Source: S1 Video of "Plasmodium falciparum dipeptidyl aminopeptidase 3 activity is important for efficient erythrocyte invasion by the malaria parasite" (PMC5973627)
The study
The authors tag, delete and inhibit DPAP3, a cysteine protease, in parasites grown in cultured human red blood cells, and ask where the protein is and what it does in the blood-stage cycle.

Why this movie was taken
To follow tagged DPAP3 in living parasites late in the cycle. The cells are red blood cells carrying schizonts (the late, multiplying stage) of the control line E7ctr, in which DPAP3 is fused to mCherry. Schizonts were held for 4–5 h with C2, a reversible inhibitor of the parasite kinase PKG that stops them before they leave the host cell; C2 was then washed out and imaging began 6 min later. Left: DIC (transmitted light). Right: mCherry fluorescence (red) of the same field; part of the red signal is autofluorescence of hemozoin pigment. Images were acquired every 5 s (DIC) and 25 s (mCherry); the interval between the frames of this file is not stated and no clock is visible in the frames supplied. Scale bar 10 µm.

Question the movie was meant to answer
Does the DPAP3-mCherry signal of individual infected cells change after C2 removal, and if so, how does this relate in time to what is seen in DIC?

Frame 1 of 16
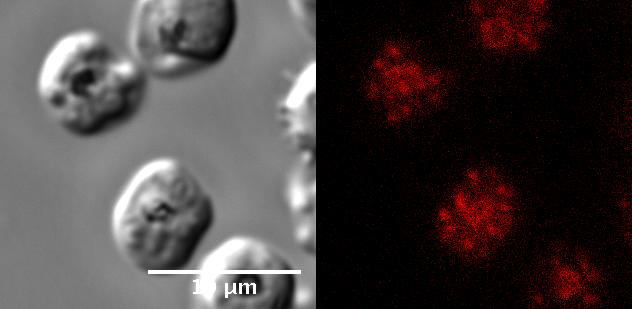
Each infected red cell here holds a mature schizont: daughter merozoites packed around a residual body with the parasite's hemozoin crystals, enclosed by the parasitophorous vacuole membrane and then the host membrane. In other work, rising cGMP activates PKG, which triggers calcium release and discharge of the protease SUB1 from merozoite organelles called exonemes into the vacuole. The vacuole membrane then breaks down, and minutes later the red cell membrane ruptures and merozoites escape. C2 held these parasites just before that step, so washout should release them roughly in step, and the movie asks whether DPAP3-mCherry leaves a cell before, during or after rupture.

At this point the schizonts in view are still unruptured: the central cell keeps a continuous outline, with rounded and elongated merozoite-like contours around dark pigment, and no free merozoites are seen. DPAP3-mCherry lies in scattered puncta over a weaker diffuse signal, which fits storage in small compartments of individual merozoites, probably secretory organelles, though this resolution cannot identify them. The signal over the pigment is partly hemozoin autofluorescence, so the puncta away from it are the better measure of DPAP3. DIC cannot show here whether PKG is already active or the vacuole membrane still intact.

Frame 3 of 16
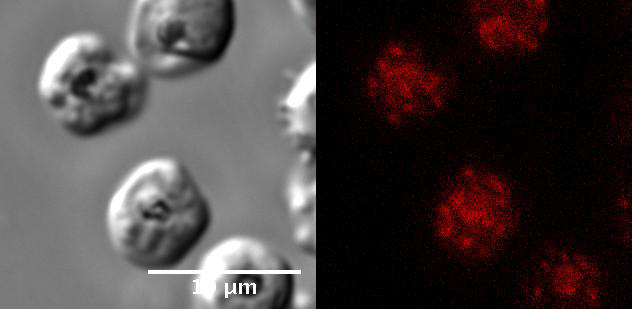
The schizonts are still held inside their host cells: none has ruptured, and DPAP3-mCherry remains in all of them. The central cell is the one that changes most. Its outline becomes slightly rounder as it shifts about 0.2 µm, its apparent area rises by no more than about 5%, and the ring-like contour beside its pigment fades while other merozoite-like contours persist. In other work the vacuole rounds up, without swelling, before its membrane breaks and the host cell opens (PMC11731718), so this could be an early step of that kind. The change is small and the outline stays angular, so a slight tilt or focus change would look the same and I would not call it vacuole breakdown.

DPAP3-mCherry is not lost here. The central cell's total signal is unchanged within about 5%, and although its puncta look a little softer, those of the neighbouring schizont soften equally, which points to imaging rather than discharge. If PKG has resumed signalling since washout, its effects have not yet produced a loss of DPAP3 from any cell.

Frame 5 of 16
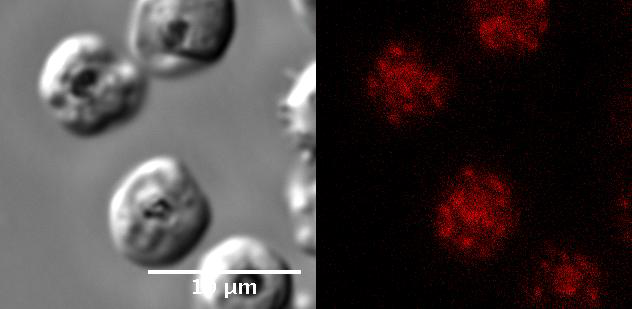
The schizonts remain intact and full of merozoites, so none has reached rupture. What moves is inside them. In the cell at the upper edge, the hemozoin changes shape and position at each step while the host outline holds, so its crystals are probably tumbling in the fluid of the old digestive vacuole. In other work such crystal motion is normal in living parasites, so it is not a sign of egress. In the schizont touching that cell, the merozoite contours opposite the pigment shift and soften, and its indented margin smooths slightly. Merozoites jostling or an early loosening of the vacuole could do this, but so could a small focus change.

DPAP3-mCherry gives no new information: its pattern is identical down to the grain, so one fluorescence image is probably being repeated between its slower acquisitions. Unchanged puncta here therefore cannot show that DPAP3 was retained over this interval.

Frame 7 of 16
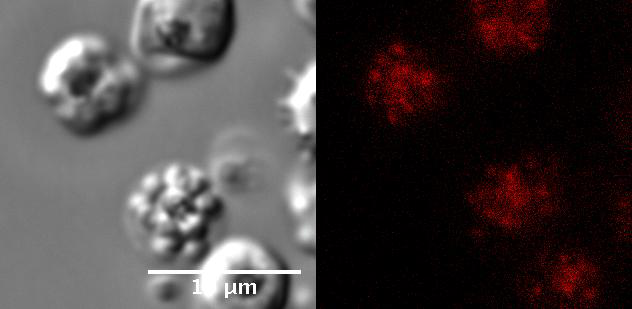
The central schizont has opened: between consecutive frames its continuous outline gives way to a rosette of separate, round merozoites around the pigment. The host cell's haemoglobin has probably leaked out too, which would explain why the merozoites now stand out so sharply. A faint rim still borders part of the rosette, so a leaky host membrane may hold most merozoites for the moment, while blurred bodies newly outside it are probably the first ones ejected, out of focus. The pigment, nearly still until now, has jumped about 1.5 µm, which fits a sudden mechanical event. In other work, proteases activated downstream of PKG weaken the vacuole and host cytoskeleton before this opening; here only the final step is visible.

DPAP3-mCherry was still plain in this cell in its last image before rupture, taken several frames earlier, so the slow sampling could miss a discharge just before opening. The new image matches the scattered merozoites and not the closed cell, so it was taken at or just after rupture. Its signal is more spread out and about a third lower in total, while the neighbours differ by less than 10%. Partial release would explain this, but so would dispersal out of the focal plane, and pigment contributes to what remains. The neighbouring schizonts stay intact and labelled, so release is not fully synchronous.

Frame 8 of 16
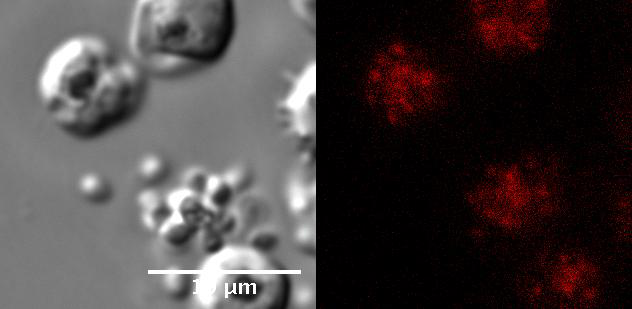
The freed merozoites now disperse. The compact rosette opens up, its root-mean-square radius growing from about 2.8 to 3.5 µm. Several merozoites sit alone, one nearly 8 µm from the hemozoin core and some 3 µm beyond the nearest place in the former rosette, while others stay around the hemozoin and residual body. In other work the opened red cell membrane curls and buckles, which favours merozoite dispersal (PMC11731718), and that probably drives the sudden expansion. The push itself is not seen: with frames probably 5 s apart, since the fluorescence updates every fifth frame, a micrometre-sized merozoite could also diffuse 2-3 µm between frames without any force. Spreading quickly probably helps merozoites reach new host cells before they lose infectivity. Those still by the pigment may be adhering to it or to membrane remnants.

The faint rim that bordered part of the rosette is no longer clear, so any host membrane still holding these merozoites has probably collapsed or moved out of focus.

DPAP3-mCherry shows the same image as before, so it cannot tell us whether the scattered merozoites carry the protein. The schizonts nearby remain unruptured; the contents of the one next to the upper-edge cell look rearranged around its pigment, but focus could explain this.

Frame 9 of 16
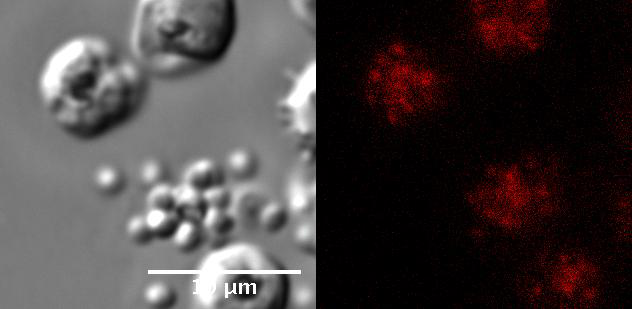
The burst phase of egress has given way to slow, passive drift. The merozoites around the hemozoin and residual body loosen into separate round cells, but the group as a whole spreads little further. Isolated merozoites shift only a micrometre or two in different directions, and one moves back toward the cluster. This fits an outward push that is already spent, leaving Brownian motion, weak flow and settling; sharper outlines on some merozoites probably mean they sank into focus. Those around the pigment may still be lightly attached to it or to membrane remnants. A faint round body beside the cluster stays in place and could be a piece of collapsed host membrane, though an out-of-focus object is possible.

The neighbouring schizonts remain closed, and the pigment of the upper-edge cell keeps changing shape. DPAP3-mCherry is again the same repeated image, so its pattern predates this arrangement and cannot show whether free merozoites retain the protein.

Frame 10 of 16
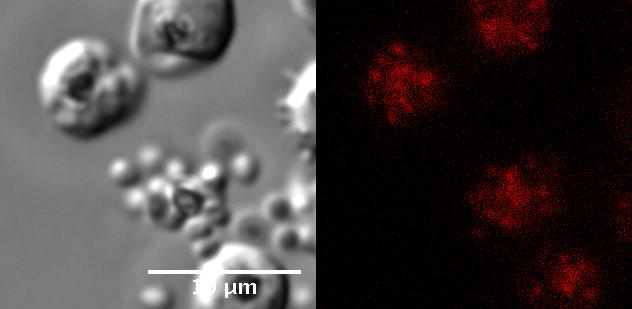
The released merozoites separate from one another and from the pigment while the group as a whole spreads no further: its radius stays near 3.5 µm. The cluster around the hemozoin opens into a looser, irregular group. Two merozoites now lie between it and the schizont below, and the angular, dark-edged pigment with its residual body is exposed at the centre. The merozoites move in different directions, and one isolated merozoite sits about a micrometre closer to the group, so this looks less like a second burst than weak attachments giving way under Brownian motion and flow. Recoiling membrane remnants could still contribute.

Several pale, dark-centred discs now surround the group, including a larger one above it. The smaller ones are probably merozoites out of focus, which weakens my reading of the faint body as collapsed membrane.

The neighbouring schizonts remain closed, though the contents of the one touching the upper-edge cell shift again. DPAP3-mCherry is still the repeated image and says nothing about this step.

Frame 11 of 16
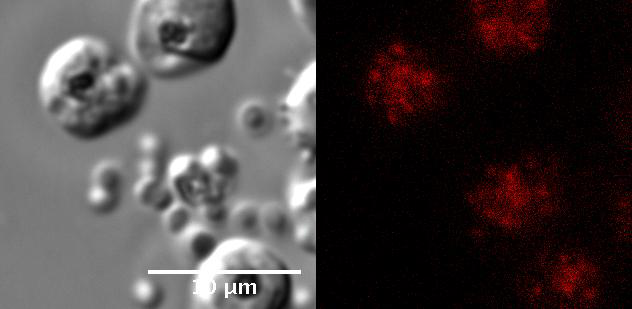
The freed merozoites keep separating from the parasite's waste. The group breaks into smaller sets: a short row lies on one side, a pair sits farther out, and only a few merozoites still cap the hemozoin and residual body. This core itself moves about a micrometre away from the schizont below, so the remnant is not anchored and probably drifts with the fluid as weak contacts break. Merozoites move in several directions, which again fits Brownian motion and local flow better than a second push. One rounded merozoite rests against that schizont. I read this as passive contact, with no sign of reorientation or entry.

The neighbouring schizonts stay closed. Merozoite contours and pigment look crisper in both upper cells at once, so a small focus shift is more likely than a simultaneous step toward egress.

DPAP3-mCherry is still the repeated image, with signal where the cluster no longer lies, so it cannot show whether the dispersed merozoites carry the protein.

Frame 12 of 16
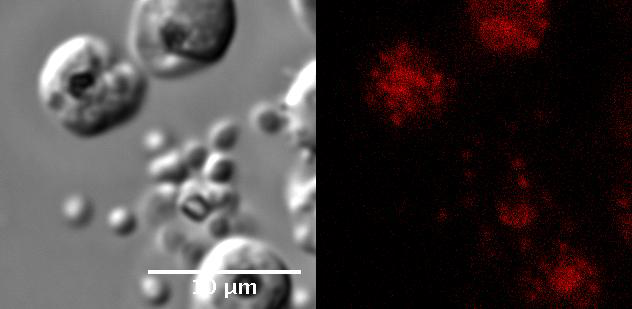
The released merozoites are now spread enough for a fresh mCherry image, the first update since frame 7, to show that most of the bright signal over this parasite has gone. The total has fallen by about half again since the frame 7 image, to roughly 30-40% of its level before rupture. The largest remaining patch sits on the hemozoin core. Pigment autofluorescence probably supplies much of it, since parasites of this study that lack DPAP3 show a compact spot over their pigment. Several faint specks lie near separate merozoites, including one beside the pigment-free merozoite farther out, so some DPAP3 is probably retained. In other work free merozoites contain DPAP3, and it is also found in the medium (PMC5839547). The unruptured neighbours are 15-20% brighter than in the previous image, which argues against bleaching. Discharged DPAP3 diluting into the medium would explain the drop, but so would the spreading of merozoites beyond the focal plane. The updates come five frames apart, so frames are probably 5 s apart and the loss runs through two 25 s intervals: one contains the rupture and the other follows it.

Merozoites keep separating in several directions, while the core turns and drifts back about 1.5 µm toward the schizont below. The merozoite that rested against that schizont is no longer clearly there, which supports passive contact.

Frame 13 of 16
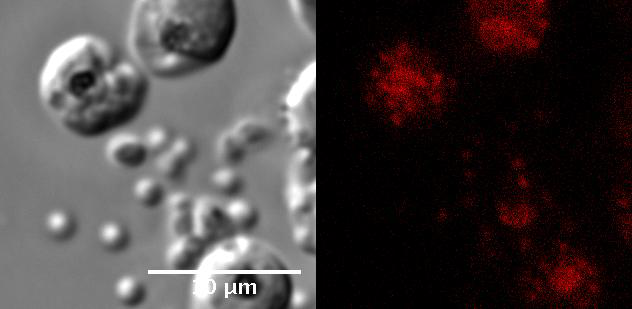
The freed merozoites scatter further, and flow probably now contributes more than Brownian motion. The isolated merozoites away from the core all shift by roughly 1-1.5 µm in broadly the same direction, while the settled schizonts hold their places. Not everything follows: the row beside the pigment breaks up, with some bodies now lying close to the schizont that touches the upper-edge cell, and the core apparently moves the other way, against the schizont below. A few merozoites still surround this core, so residual sticking to it or to membrane remnants is likely. Its angular pigment is no longer crisp, probably because the crystals have tumbled or left focus.

The dark oval body near the neighbouring schizont looks larger than one merozoite; it may be defocused or two overlapping. Nothing shows attachment or entry.

That schizont remains closed, and its sharper, more granular merozoite contours could mean loosening or focus. DPAP3-mCherry repeats the previous image, so retention in these merozoites is not tested here.

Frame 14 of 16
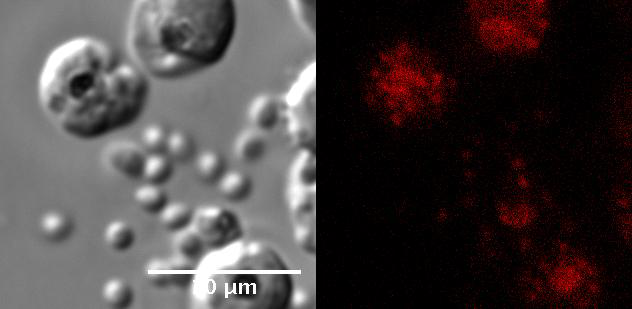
The freed merozoites now lie mostly as single round cells, and the parasite's waste is left behind as a separate body. The clumped contours between the core and the upper schizonts resolve into individual merozoites, while the hemozoin reappears crisply within a rounded body, probably the residual body, with only one or two merozoites close by. Their remaining contacts therefore seem weak, although bodies settling into focus would also make them look more separate.

The isolated merozoites shift by less than about a micrometre in different directions, so the common flow I favoured at frame 13 was not sustained; Brownian motion with brief local currents fits better. The dark oval body blurs and shifts, so its size probably reflects defocus. Merozoites near the surrounding cells show no clear attachment or entry.

The neighbouring schizonts stay closed, with slight changes in their merozoite contours. DPAP3-mCherry is still the frame 12 image, so it cannot be assigned to merozoites in their new positions.

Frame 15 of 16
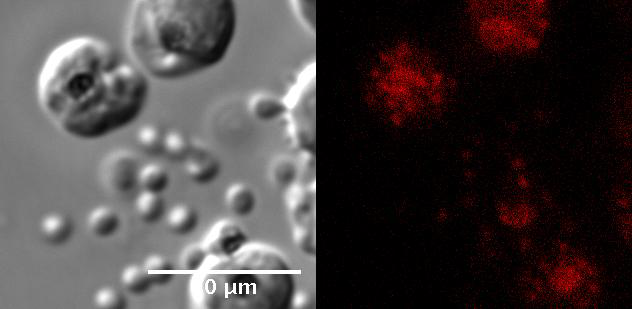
The freed merozoites are still being rearranged by their surroundings, with no second outward push. Neighbours separate or come together in different directions: the one beyond the cluster barely moves, while the next shifts about 1.5 µm. The hemozoin-containing residual body also moves about a micrometre and settles against the schizont below, its crystals now a compact dark mass. This fits Brownian motion and weak local flow, and the core may be sticking lightly to that host cell.

One merozoite, close to the spiky red cell in the previous frame, now looks teardrop-shaped, with its narrow side reaching that cell's margin. This is the clearest candidate for contact with a new host cell so far. It does not show apical attachment: in other work merozoites glide on the host surface and reorient before entry, and their broader end is now held to be the apical, invasive one (PMC13212327). A stretched tether, attachment by the rear or chance overlap of a blurred body would also look like this. The cell's margin was bumpy from the start, so its spikes need not be a response.

The neighbouring schizonts stay closed. DPAP3-mCherry repeats the frame 12 image, so it cannot test retention in these merozoites.

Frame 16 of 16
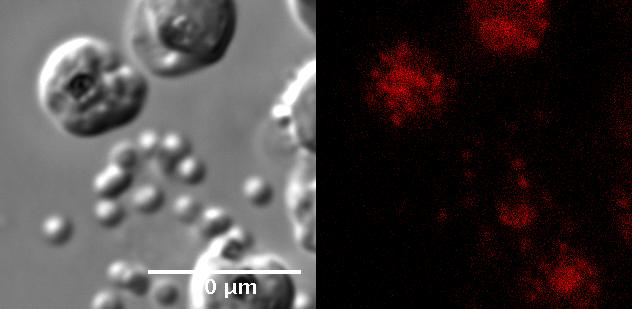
The free merozoites are still passively rearranged, while one has probably made closer contact with a red cell. The teardrop-shaped merozoite is no longer at its former place; a bright, sharp body about a micrometre away now lies on the margin of the spiky cell, within about half a micrometre of where the narrow tip touched. It has the same shading as the free merozoites but looks somewhat smaller, so I read it as probably that merozoite now against the membrane; a membrane bulge, or another body coming into focus, remains possible. The margin had already lost its most prominent spikes before this contact, so its smoothness is not clearly a response, and no entry is visible. Elsewhere, merozoites shift in different directions into a loose arc, as Brownian motion and weak flow would produce, and the hemozoin core remains against the schizont below.

The neighbouring schizonts are still closed. Pigment changes again in the upper-edge cell, and merozoite contours sharpen in the one touching it, possibly through focus.

DPAP3-mCherry is still the frame 12 image. The movie therefore links one cell's signal loss to egress, starting after the last image of the closed cell and continuing once the merozoites were free. It cannot say whether the loss began just before or at rupture, nor separate secretion from merozoite dispersal.

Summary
A mature schizont is a red cell packed with merozoites around hemozoin. In other work, PKG triggers release of SUB1, the vacuole membrane breaks down, and the host membrane then ruptures. C2 held the parasites before this cascade; only its final step is visible here. Taking frames as 5 s apart (inferred from the fluorescence updates), the central schizont stayed closed, with DPAP3-mCherry in puncta and a weaker diffuse signal, until about 25-30 s into the clip. By frame 7 (~30 s) its outline had given way to a rosette of separate merozoites, a few already outside and most perhaps still held by a leaky host membrane. At frame 8 (~35 s) the rosette expanded; membrane recoil is the likely cause, though diffusion alone could cover much of that distance in 5 s. The group then held its size until frame 10 (~45 s) while merozoites came apart within it, and spread further until frame 14 (~65 s), probably by Brownian motion and weak flow. The hemozoin core ended against the schizont below. In the frame 12 image (~55 s) most of the concentrated mCherry signal had gone. The neighbouring schizonts stayed closed and labelled, so egress was not fully synchronous. Small outline changes in the two upper cells are no larger than focus could produce.

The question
The movie answers it partly. DPAP3-mCherry changes strongly only in the cell that egresses. It is steady in both images before rupture (frames 1 and 2), about a third lower and more diffuse in the image shown with frame 7, which fits the opened cell and not the closed one, and down to roughly 30-40% in the image first shown at frame 12, as a core patch and faint specks. Closed neighbours keep their signal (within 10%, then 15-20% brighter), so bleaching is unlikely. The loss therefore begins somewhere in the 25 s that contain rupture and continues in the next 25 s, which argues against complete loss beforehand. Nothing was sampled in the last 20-25 s before rupture, when the vacuole membrane would be expected to break, and DPAP3 discharged into the still-closed host cell would remain trapped there. In a replicate movie of the study the signal is about a fifth lower in an image that fits the last closed stage, with merozoites already rearranged, and falls mostly after opening. This is compatible with discharge starting shortly before rupture. Merozoite dispersal and defocus could also lower the signal, and only one cell ruptures here.

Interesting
1. The signal falls in two steps of similar size, and the second comes after the host cell has opened. Continuing release, slow escape from membrane remnants or merozoites leaving the focal plane could each explain this. Confidence in the two steps is moderate, in a cause low. Faster volumetric fluorescence imaging with a vacuole-membrane marker and a non-secreted merozoite marker would separate them.

2. Faint mCherry specks lie away from the core after egress (frame 12 image), fewer than the merozoites in view. Some merozoites may retain DPAP3 and others lose it, or many may simply be out of focus. The core patch is probably largely pigment, because parasites of this study lacking DPAP3 show a compact spot over their hemozoin. Confidence is low for the specks and moderate for the core. Fast volumetric imaging with an apical organelle marker would test this, with untagged parasites as the autofluorescence control.

3. A merozoite comes close to the spiky red cell (frame 14), touches its margin with its narrow side (frame 15) and probably lies on the membrane in frame 16. The spikes were already less prominent before contact, so smoothing is not clearly a response, and the narrow side may not be the invasive end. Confidence is low to moderate for contact and very low for early invasion. Longer imaging with labelled merozoites, with or without an invasion inhibitor, would show whether entry follows.

